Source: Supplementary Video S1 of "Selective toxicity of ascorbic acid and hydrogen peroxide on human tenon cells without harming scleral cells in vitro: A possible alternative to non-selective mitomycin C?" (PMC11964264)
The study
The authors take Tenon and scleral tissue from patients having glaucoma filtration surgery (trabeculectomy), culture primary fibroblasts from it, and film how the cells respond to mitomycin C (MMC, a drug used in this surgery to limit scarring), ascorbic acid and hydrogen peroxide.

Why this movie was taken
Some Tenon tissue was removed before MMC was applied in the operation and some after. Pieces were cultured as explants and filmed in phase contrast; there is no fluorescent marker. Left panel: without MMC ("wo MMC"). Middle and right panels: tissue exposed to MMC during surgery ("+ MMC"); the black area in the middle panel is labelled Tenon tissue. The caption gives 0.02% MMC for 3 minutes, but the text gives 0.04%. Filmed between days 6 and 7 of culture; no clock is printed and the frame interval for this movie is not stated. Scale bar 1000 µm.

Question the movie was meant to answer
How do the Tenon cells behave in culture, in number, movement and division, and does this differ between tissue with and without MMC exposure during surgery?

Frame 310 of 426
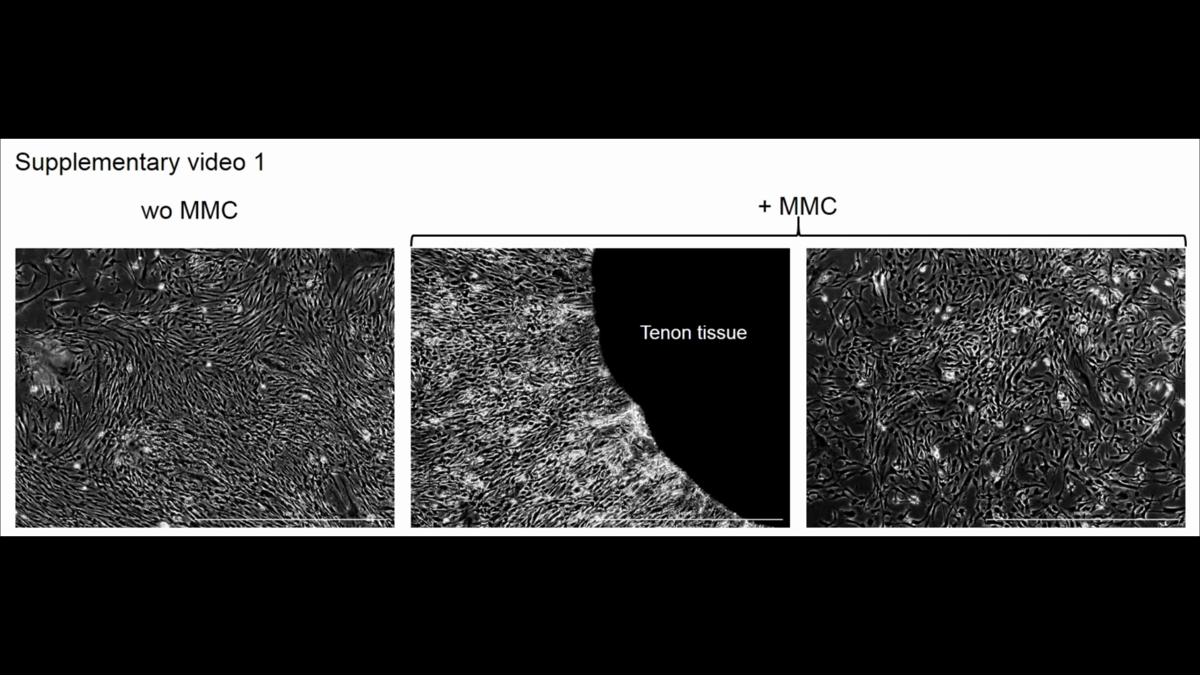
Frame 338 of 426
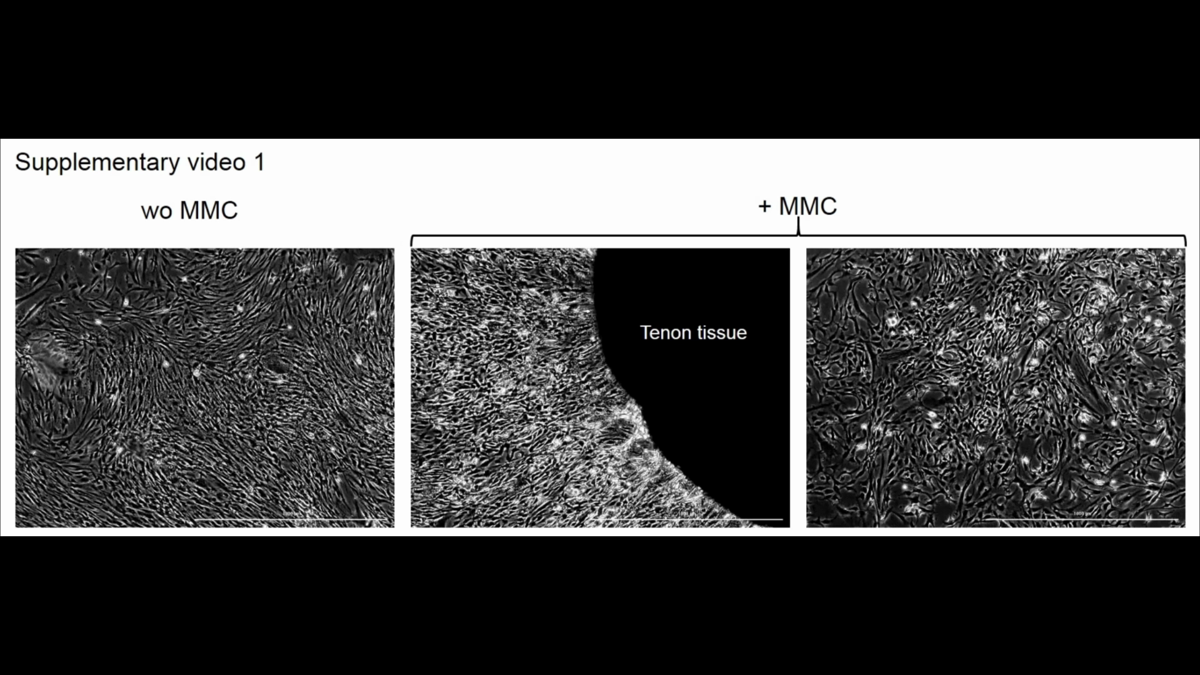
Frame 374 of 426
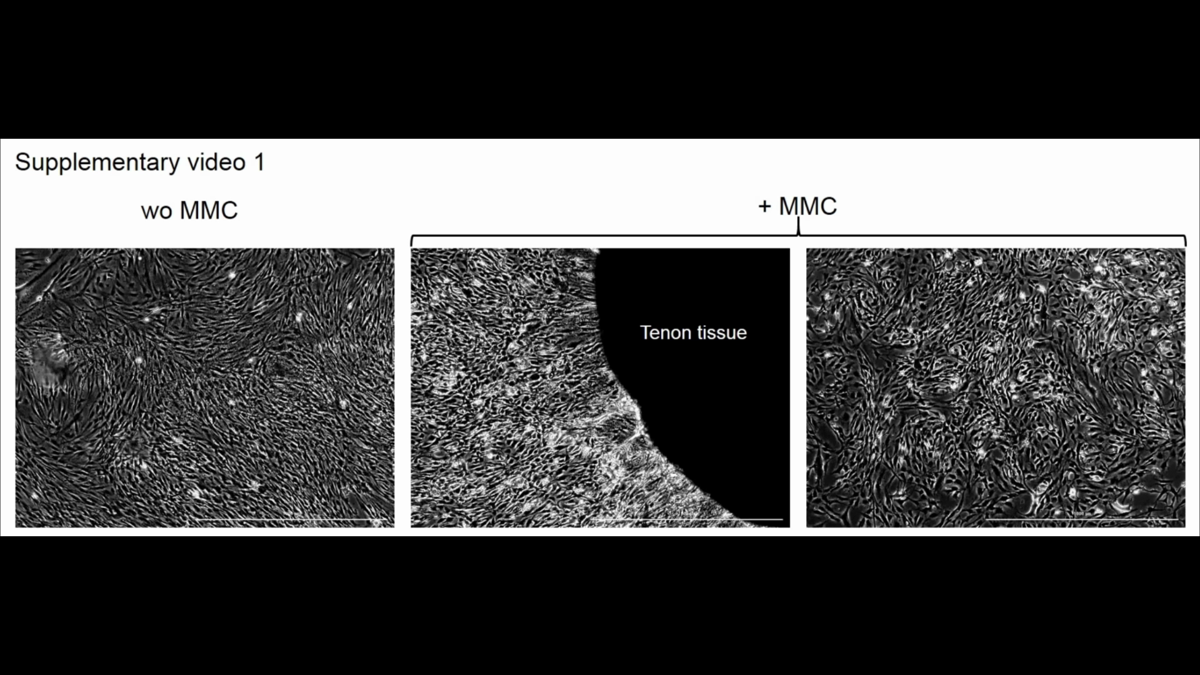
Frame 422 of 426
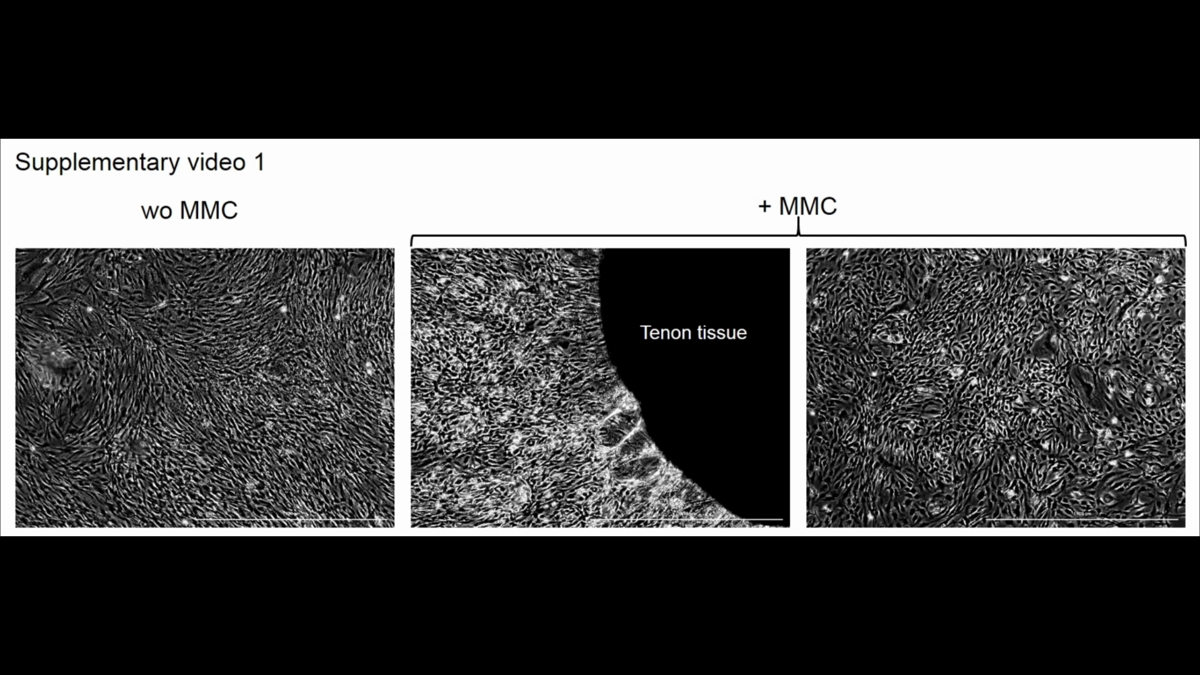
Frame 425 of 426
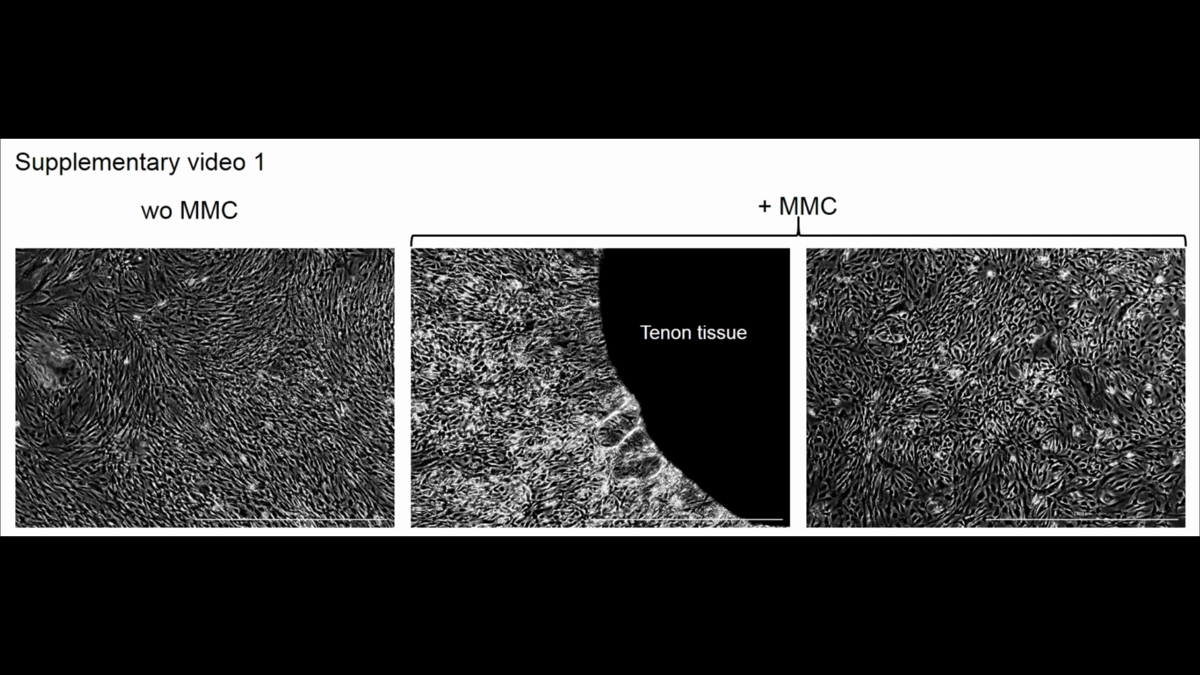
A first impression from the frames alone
Piled fibroblasts reorganise into a row of radial cords separating oval, spindle-floored windows. Seen: a dense bright patch at the tissue edge (about 255-291) breaks into bright ridges running outward from the tissue. They bound one oval window by 328 and a row of similarly sized ovals by 400-425. Spindles remain visible on the window floors, so this is not simple detachment. Established: contractile fibroblasts on a compliant or layered substrate can gather into cords between anchors. Inference: a multilayer anchored to the explant may be dewetting or condensing under tension, with a preferred spacing, perhaps along deposited matrix. The background does not predict this, and it resembles an early step of scar-like bundling. With no unexposed explant edge filmed, it cannot be assigned to MMC.

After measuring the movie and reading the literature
Scar-forming cells bundle into cords beside cultured tissue
At one spot beside one piece of eye tissue in a dish, a crowded patch of fibroblasts brightens and then gathers into thin bright cords running out from the tissue, with three oval openings in which spindle cells can still be seen.

What could not be tested comes first. No cord was cut, no myosin inhibitor, z-stack or matrix stain exists, and only one explant edge was filmed. An optic-flow check for an upper layer sliding apart showed no such signal, although it was coarse and had no positive control. Tension and layering are therefore inferences.

What is seen is one event at one site: three windows and the cords around them. Tenon fibroblasts crowd at the lower edge of the MMC-exposed explant. A diffuse bright patch forms, then breaks into thin cords running out from the tissue, with oval openings between them. At the three later window sites brightness stood at 131-156 in frame 284 and at 62-79 in frame 425. Spindle cells stay visible on the floors, so this is thinning to a remaining cell layer, not bare plastic. Strong line structure beside this edge rose from 1.5% to 10-12% of the area; no control exceeded 3.4%.

Several measurements temper this. Controls rose too, though far less. The strongest single line beats all controls only at the start and from frame 399. Only the first window opened cleanly; the second and third sites brightened again at frame 341, and the second window's area fluctuated several-fold, partly because cords drift. Far-field dark gaps can be as large as a window. Sites and thresholds were chosen after the fact.

The first reader's account also needs changing. Radial ridges were present at frames 107-130 and faded; another pair at 160-180 is visible by eye but not above controls. Spacings of 132, 99 and 180 µm give no preferred spacing. The explant edge moved about 100 µm outward, mostly before the windows opened, so tissue and cells may be mechanically coupled; which drives which is unknown.

Contractile gathering of the patch is the best explanation (about 55%). Matrix or tissue strands pulled taut by the shifting explant remain a serious rival (about 25%).

The paper uses the movie only to show outgrowth despite MMC, and Fig 1 omits this field. The nearest known result is hole opening and condensation in crowded smooth muscle sheets, which ends in clusters; fibroblasts contracting explanted tissue are also known. What is left is a new setting: radial cords over a surviving cell layer at a fibroblast explant margin, seen once. It says nothing about MMC. Cutting a cord and a fibronectin-stained z-stack would decide between the two leading explanations.

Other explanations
1. Tissue or matrix strands revealed or pulled taut as the explant shifts (about 25%). For: ridges in this stretch at 107-130, edge moves about 100 µm, cords meet the edge. Against: early ridges fade by about 200 and the later cords form inside a diffuse patch. Not excluded without matrix staining; may combine with the best explanation.
2. Redistribution by ordinary migration along shared tracks, without collective contraction (about 14%). For: no layer sliding in flow; windows change size and partly refill. Against: straight, thin, smooth cords.
3. Explant pushes outward, compresses and buckles the layer (about 5%). For: edge advance precedes the patch. Against: windows open after most of the advance.
4. Focus, halo or encoding artefact (about 1%). For: file cadence changes near 286. Against: opening runs over many distinct images, and the same images show sharp neighbours and no comparable rise in control regions.
Simple detachment or death is disfavoured: spindle cells remain on all 3 floors.

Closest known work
Nearest: PMC10008632 (opened by keyword passages). Smooth muscle cells at critical density, in 3-4 layers, open contractility-driven holes still partly covered by cells early on, then retract into aggregates; modelled as fracture and dewetting. Same: crowding, holes, condensed ridges. Differs: smooth muscle cells on fibronectin glass, ending in clusters. Left as new: fibroblasts at an explant margin, cords radial to the tissue, spindle cells still on the floor at the end of the movie, seen at one site.
PMC7648088 (opened by passages): fascia fibroblasts swarm and contract skin-fascia explants; within tissue, no outgrowth windows or cords.
PMC5415760 (opened by passages): Tenon explant protocol; spindle outgrowth, no cords in those passages.
PMC9377800 (opened by passages): muscle fibres bundle and carry tension, shown by laser cutting; other cells.
PMC10977694 (opened by passages): stromal cells condense at swirl defects; no edge cords.
PMC2764386 (search abstract only): Tenon fibroblasts contract collagen gels; different setting.

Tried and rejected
Regular spacing: not supported, 132/99/180 µm. Frame-cadence artefact: rejected. Dark-blob area alone: not discriminating, far-field blobs reach 501 px. Peak line response alone: discriminates only at the start and from 399. Grey-level variance beside the edge: not distinctive, already high in the patch. Kymograph: spoiled by the scale bar below y about 485. Optic flow for layer sliding: no signal, no positive control. Recurrent cord formation: narrowed to one earlier episode supported by measurement and one by eye only. MMC effect: cannot be assigned. Nine keyword searches (ten in all counting each call) found no report at an explant margin; only openly licensed papers were covered.

